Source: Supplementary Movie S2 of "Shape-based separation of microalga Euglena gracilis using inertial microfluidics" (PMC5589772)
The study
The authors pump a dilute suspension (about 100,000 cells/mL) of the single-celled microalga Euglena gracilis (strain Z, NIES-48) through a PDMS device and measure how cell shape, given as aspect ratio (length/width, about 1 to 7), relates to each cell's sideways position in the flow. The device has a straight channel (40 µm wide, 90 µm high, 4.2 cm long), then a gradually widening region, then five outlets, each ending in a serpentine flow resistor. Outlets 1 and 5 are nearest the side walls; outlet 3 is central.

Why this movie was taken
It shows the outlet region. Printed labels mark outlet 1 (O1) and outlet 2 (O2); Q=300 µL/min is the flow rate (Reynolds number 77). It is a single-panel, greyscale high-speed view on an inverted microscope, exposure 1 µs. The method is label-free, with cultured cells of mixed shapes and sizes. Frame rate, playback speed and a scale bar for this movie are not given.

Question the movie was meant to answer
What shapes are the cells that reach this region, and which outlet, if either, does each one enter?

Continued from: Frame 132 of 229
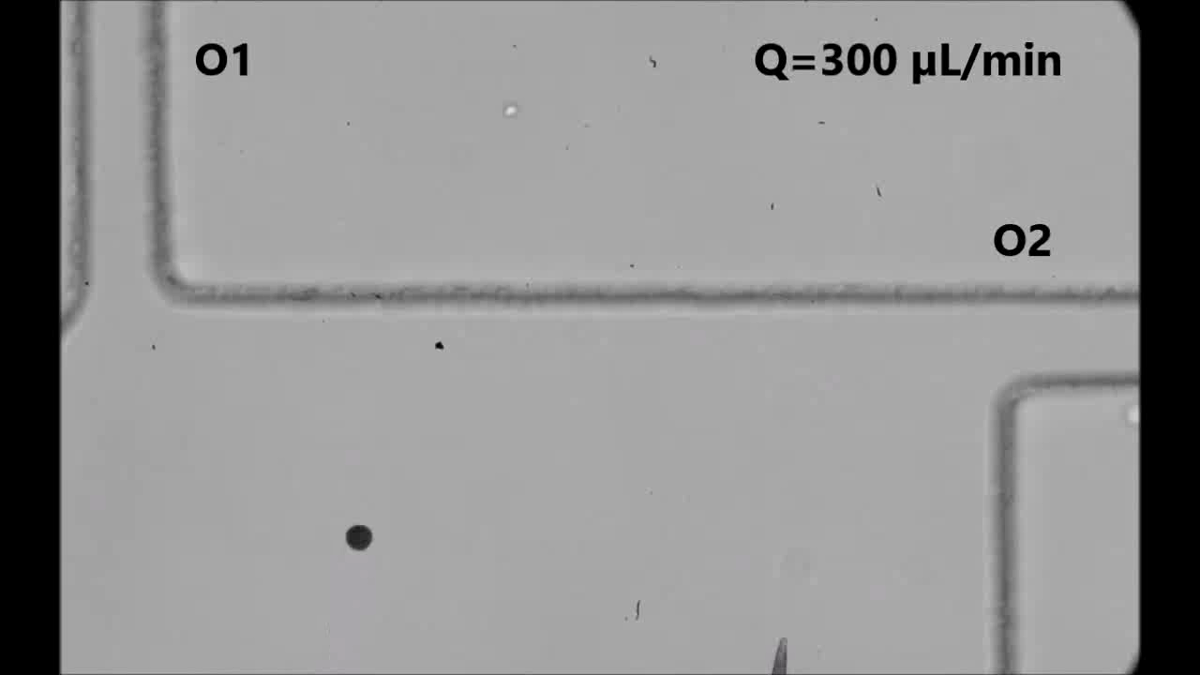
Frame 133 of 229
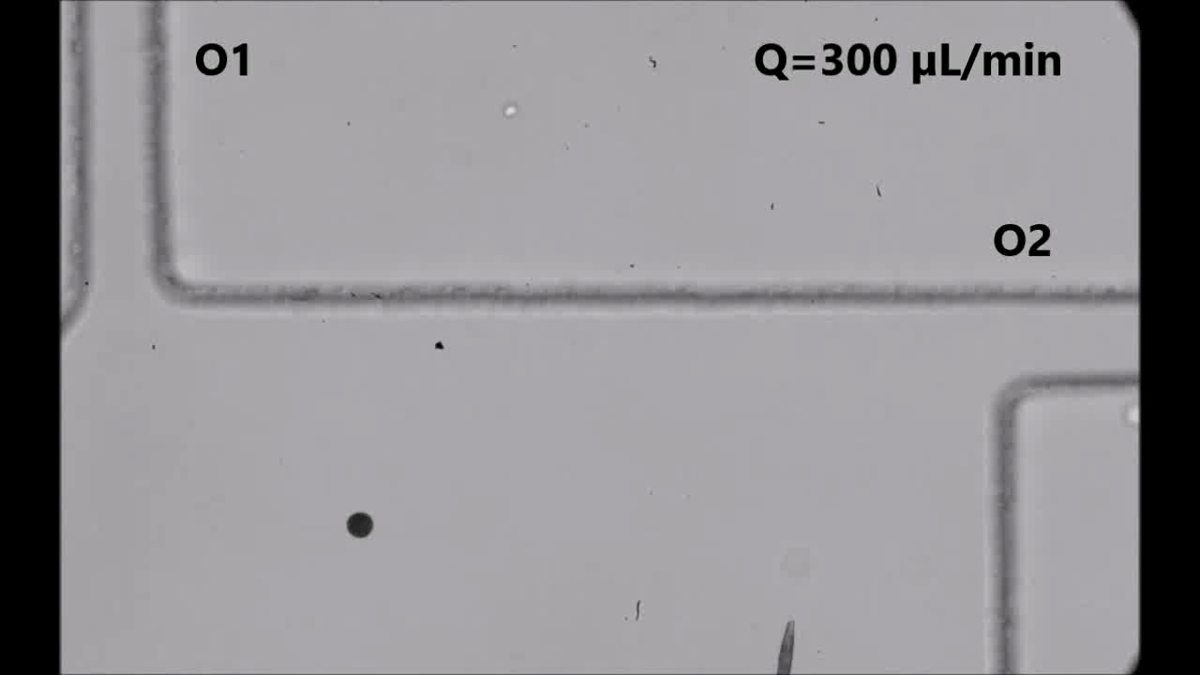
The two neighbouring cells keep to separate streams, and neither has reached an outlet. The rounded cell is carried about half a diameter toward the dividing wall, matching its earlier pace, with almost no sideways drift and an unchanged circular outline. Braking near the split has not begun for it.

The tapered *Euglena* nearer O2 moves about one and a half times as far and shifts clearly toward O2, as expected where fluid already bends toward that mouth. More of its body is now in view and is still widening toward the edge, consistent with a slender spindle, but its aspect ratio cannot be measured until the rear appears. Its axis leans less toward O2 than its path does, so the flow, not swimming along the axis, is probably setting its course.

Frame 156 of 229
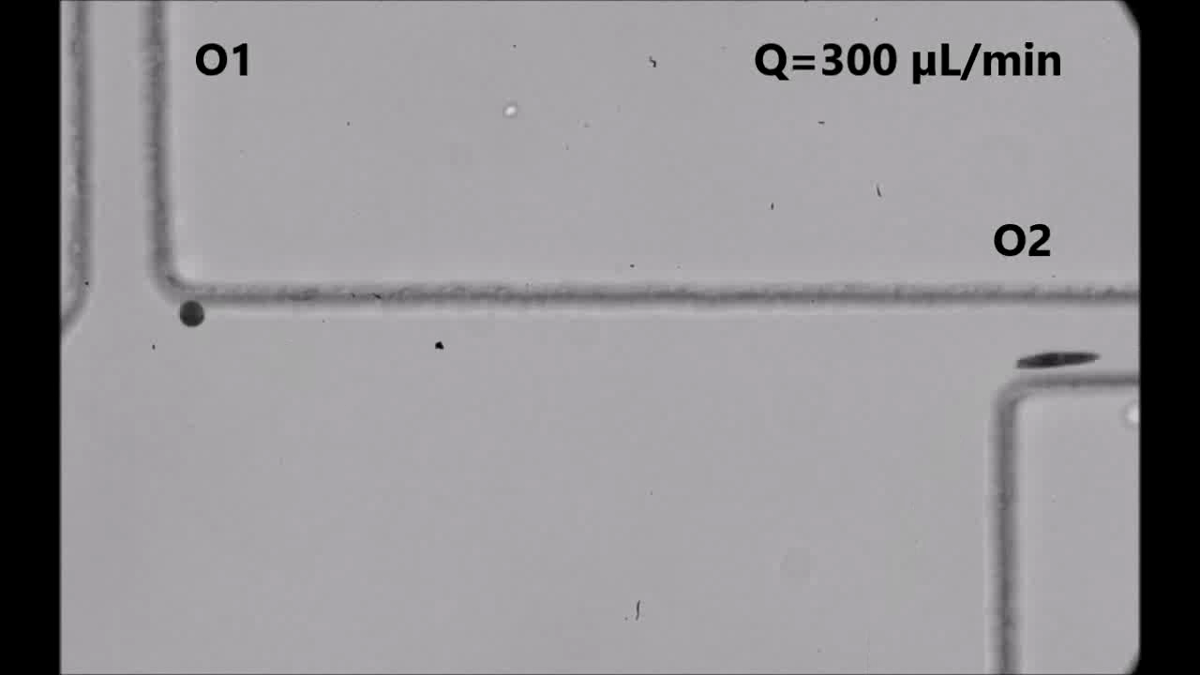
The flow is separating neighbouring cells of different shape. The stream draws the rounded cell to the O1 corner, though it is not yet inside: its slight early O2 drift reverses, it slows by about a fifth near the split, then roughly triples its speed along the wall. Its outline stays circular even as the parting fluid turns its path, where a spindle would have swung into profile, so an end-on view is now very unlikely and the cell is probably truly spherical, with a surface stiff enough to resist visible stretching.

The tapered *Euglena*, about four and a half times as long as wide, enters O2 near mid-channel and leaves. A darker, longer spindle of similar proportions follows into the O2 mouth, nearer the wall opposite the divider, as expected from its starting position farther toward O2. Both rotate into their paths and speed up at least fourfold without clear reshaping. Longer cells so far take streams farther from the side wall, probably placed there by inertial lift upstream, but the sample is small.

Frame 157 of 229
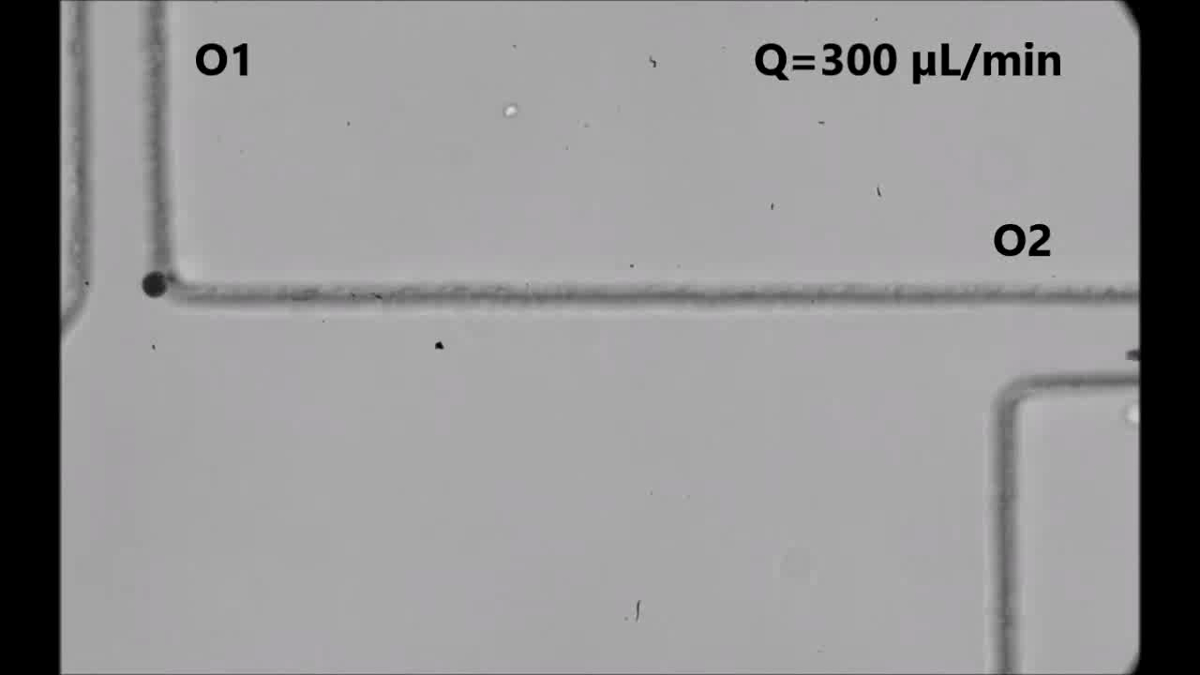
The flow is completing the sorting of these two cells. The stream bends the rounded cell around the dividing wall into the mouth of O1: in one frame it moves nearly two diameters, now heading into the outlet as well as along the wall, which all but settles its outlet. It takes the inside of the turn and overlaps the wall edge, so contact remains uncertain, but it does not stall there. Its outline stays essentially circular in this sharply curving flow, further support for a true sphere that resists visible stretching.

The dark spindle is swept along O2, moving about 1.3 of its own body lengths until only its rear tip remains in view. Its step is more than twice the sphere's, probably because it is already within the narrow outlet, whereas the sphere is only entering and keeps to slower fluid near the divider. Its rear follows the body's slight tilt away from the opposite wall, as expected of passive transport.

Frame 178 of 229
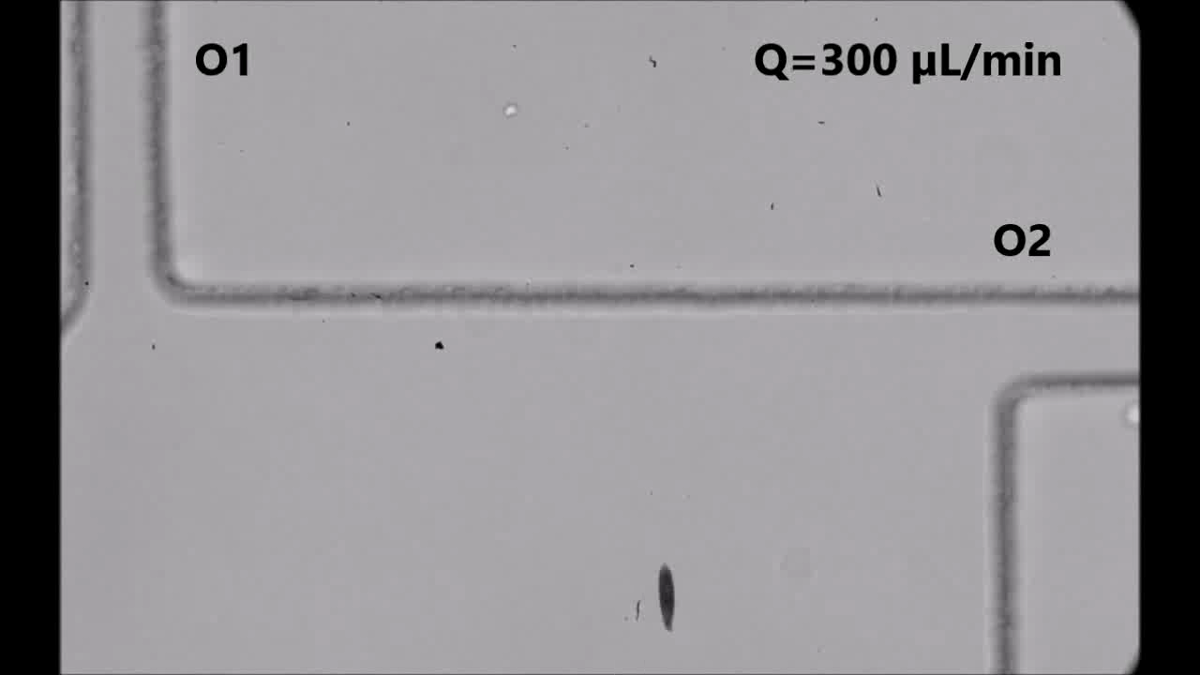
The sorting of the previous pair is complete. The dark spindle has gone down O2, and the rounded cell runs along O1 on the dividing-wall side, covering two to three diameters per frame, and leaves the view, which settles its outlet. It stays circular even beside the wall in this fast flow.

After a stretch with no cells, another slender *Euglena* arrives: a dark spindle about four times as long as wide, roughly midway between the two mouths. Its steps toward the dividing wall stay nearly constant while its sideways steps toward O2 grow slightly, so it is probably entering the region where fluid bends toward that outlet. O2 is likely, but it has not entered.

The cell leans slightly toward O1 on arrival, then turns a few degrees toward O2. Its axis still lags its path, which slants about 30° toward O2, as expected if the flow carries and turns it rather than its flagellum steering. No pellicle-driven reshaping is evident.

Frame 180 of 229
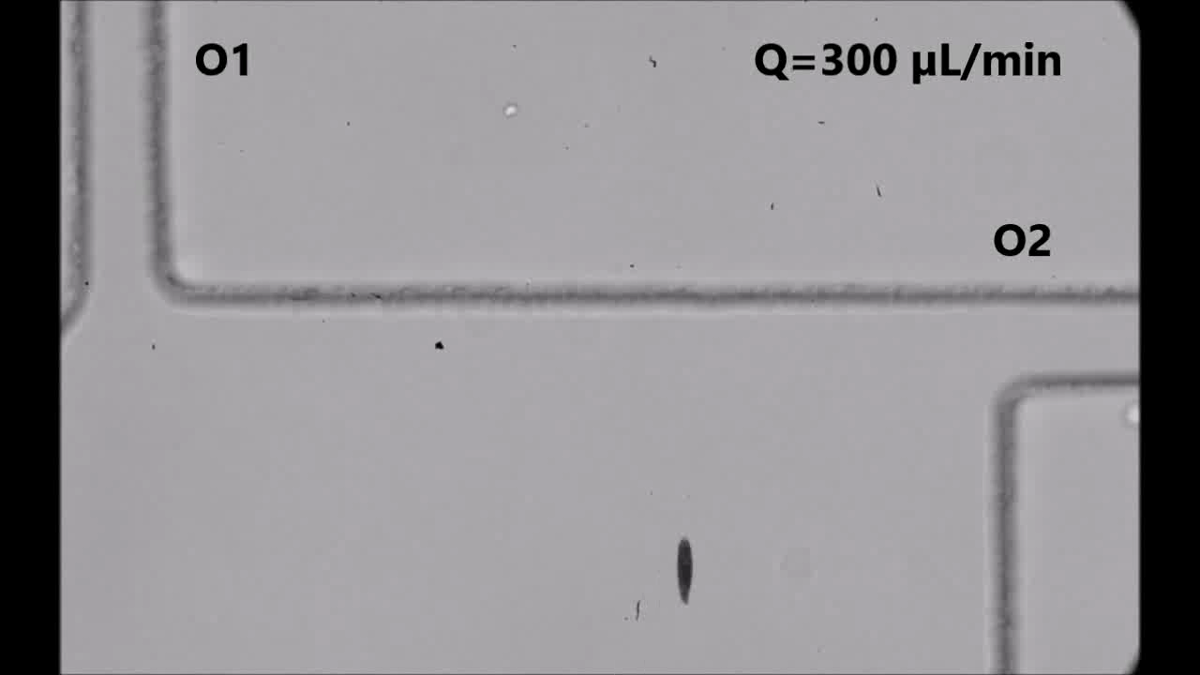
The flow keeps carrying the slender *Euglena* obliquely toward the dividing wall and O2, with no measurable braking. It covers about half a body length in two nearly equal steps, and its path slants a little over 30° toward O2, much as before. The cell is therefore still being carried by fluid that is bending toward that mouth, but it remains well upstream and has not entered.

The cell's axis turns only another 4° or so, from a faint lean toward O1 to almost perpendicular to the wall, which continues the earlier turn. The axis still lags the path by over 30°, so the cell is sliding partly sideways, as expected of a body moved by the stream rather than by its flagellum. Its outline stays about four times as long as wide, with no sign of pellicle-driven reshaping or of a new tilt.

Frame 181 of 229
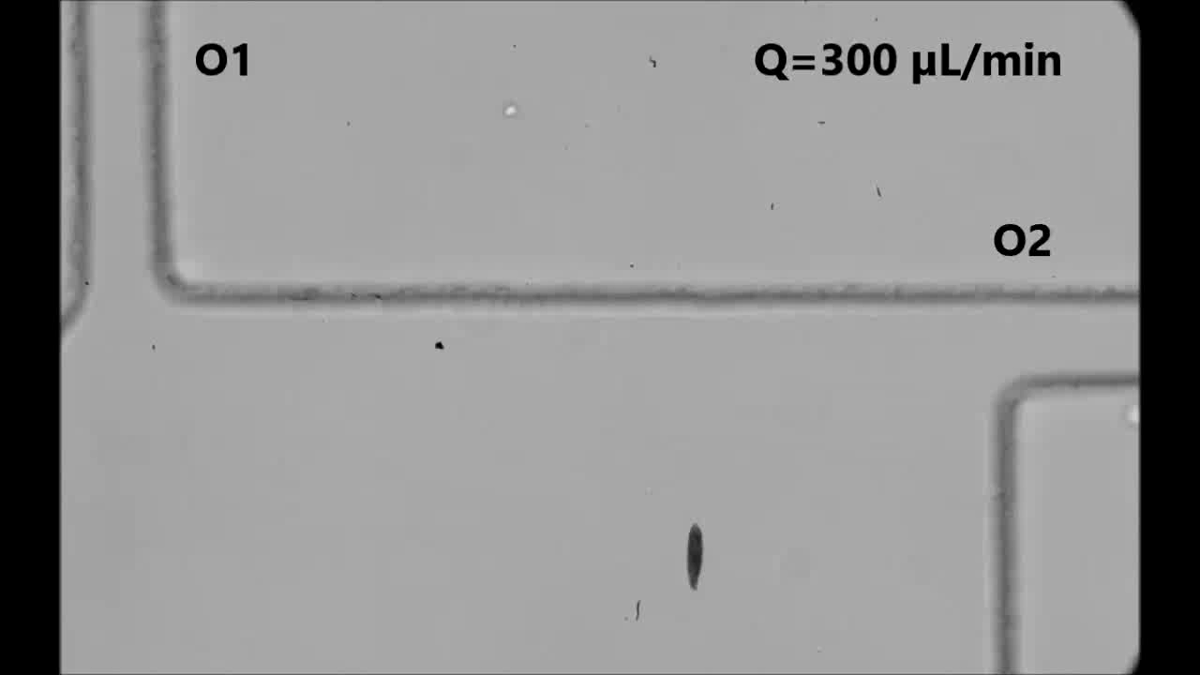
The flow keeps turning the slender *Euglena* toward O2 while carrying it at an almost unchanged pace. In this one step the cell moves about a quarter of its length, along a path that slants about 35° toward O2, perhaps slightly more than before. Strong braking near the dividing wall has therefore not begun, and the cell still has not entered O2.

Its axis passes through perpendicular to the wall to a barely measurable lean toward O2. The change is only about 2°, but it continues the turn seen since arrival, and the axis still lags the path by over 30°. Fluid gradients acting along a passive body best explain this. The outline stays about four times as long as wide, with the narrower tip, perhaps the posterior, trailing and no visible pellicle reshaping.

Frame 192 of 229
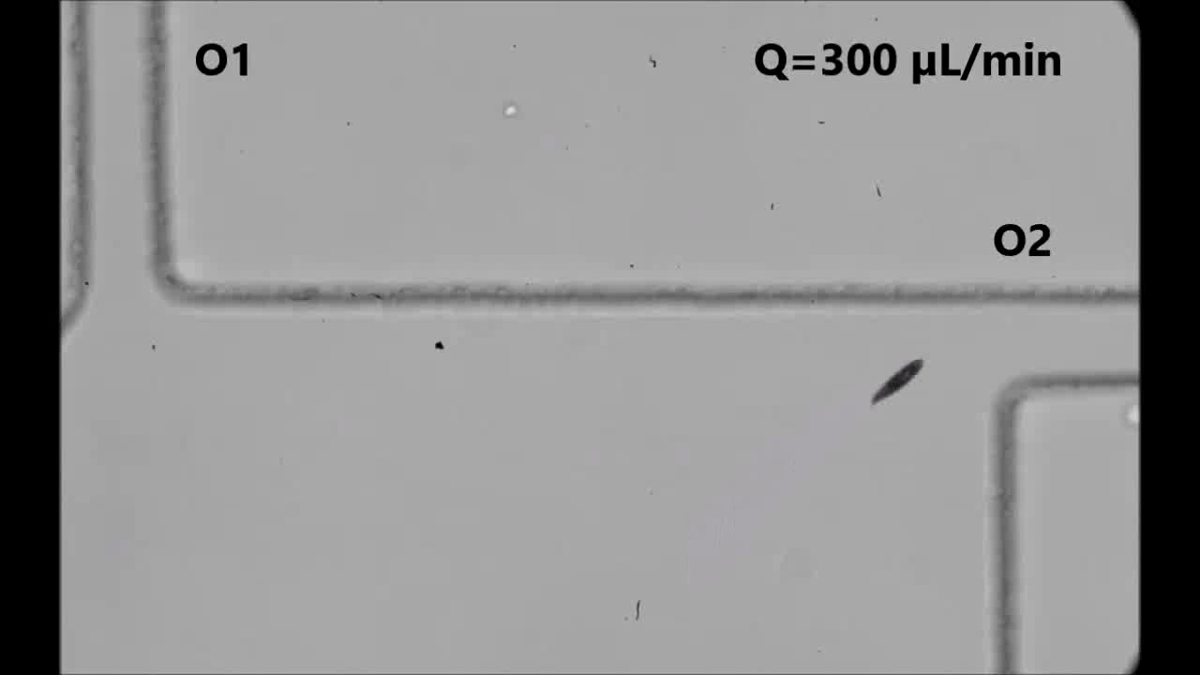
The converging stream draws the slender *Euglena* to the threshold of O2, which all but settles its outlet, although it is not yet inside. It travels about four body lengths and its speed more than doubles. The sideways step more than triples while the step toward the dividing wall also grows, so the braking I was watching for does not occur. This cell probably rides a stream well away from the stagnation zone and directly into the narrowing mouth.

The cell's axis turns nearly 50°, fastest as it accelerates, while its path bends only about 20°. The lag between them falls from over 30° to under 10°, as expected when stretching flow aligns a passive, elongated body with its stream. The cell stays about four times as long as wide with its narrower tip trailing, so neither flow stretching nor pellicle reshaping is evident. Bright specks are now visible inside it, possibly paramylon.

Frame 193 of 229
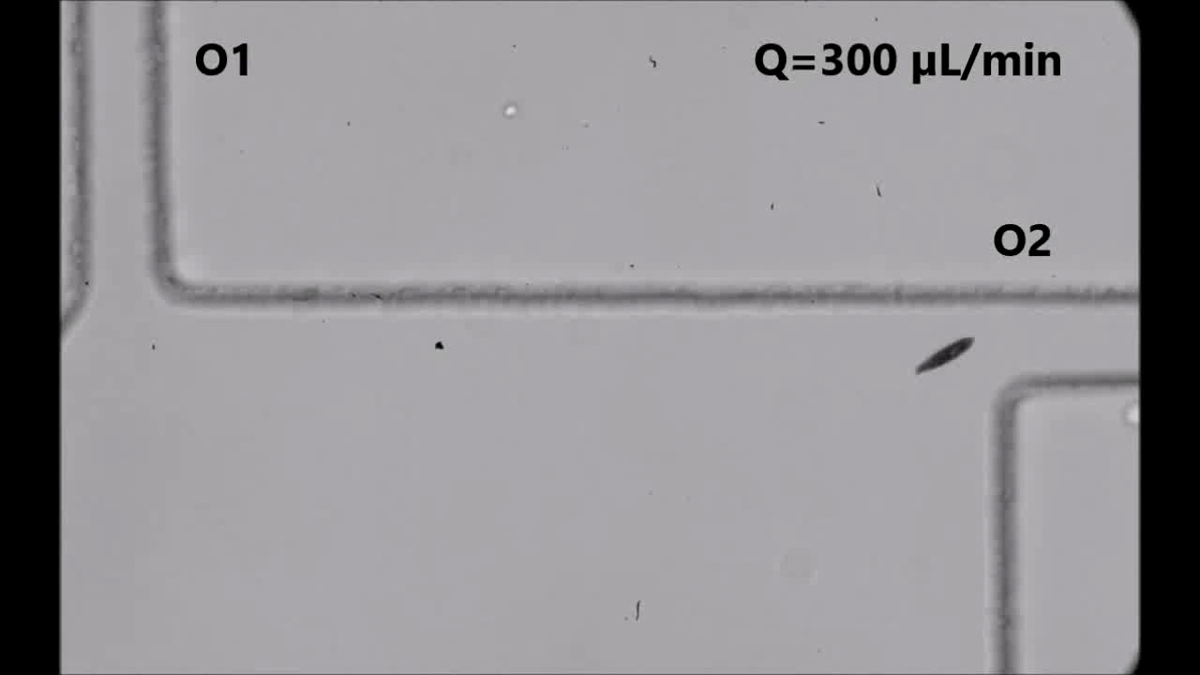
The stream feeding O2 is pulling the slender *Euglena* into line with the outlet at an increasing pace. In this single frame the cell advances about four-fifths of its length, roughly three times its step when it was well upstream, and almost two-thirds of its motion now runs along the dividing wall toward O2. Fluid converging on the narrow mouth would cause this acceleration. The cell is still just short of the entrance, but its leading tip already lines up with about the middle of the channel.

Its long axis turns another 10° or so, to about 30° from the dividing wall, nearly matching its path over this step. The lag that persisted upstream has therefore almost closed, as expected when stretching flow aligns a passive, elongated body. The outline remains about four times as long as wide, so this faster flow still neither visibly lengthens the cell nor provokes pellicle reshaping.

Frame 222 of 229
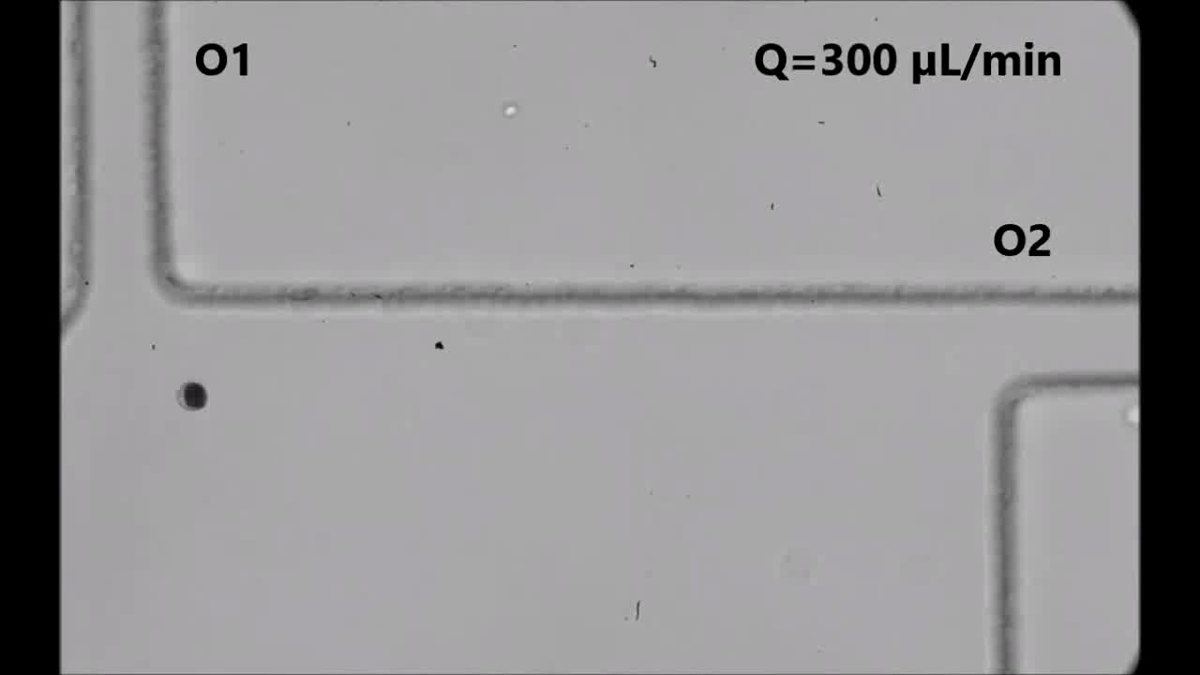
The flow is now delivering a second rounded cell toward O1. First, the slender *Euglena* completes its passage: it enters O2 clear of both walls, its axis swinging nearly parallel to the channel, and is carried out of view within two frames, so its outlet is settled. After an empty stretch, a round cell with an aspect ratio near 1 arrives on the side-wall side and covers about nine diameters. Its slight drift toward O2 fades, then reverses toward O1, and its last steps are about one and a half times as long as its first. Speeding up here, rather than braking as the plump first cell did, suggests a stream clear of the stagnation zone and converging on O1. It is within about three diameters of the mouth, so O1 is very likely but not yet shown.

Dense contents fill most of this cell, leaving a pale crescent, perhaps cytoplasm free of chloroplasts and paramylon or a gap beneath a surrounding envelope. The crescent keeps facing the side wall, so unlike the earlier unmarked sphere, this one shows little in-plane spin, implying weak local rotation of the fluid.

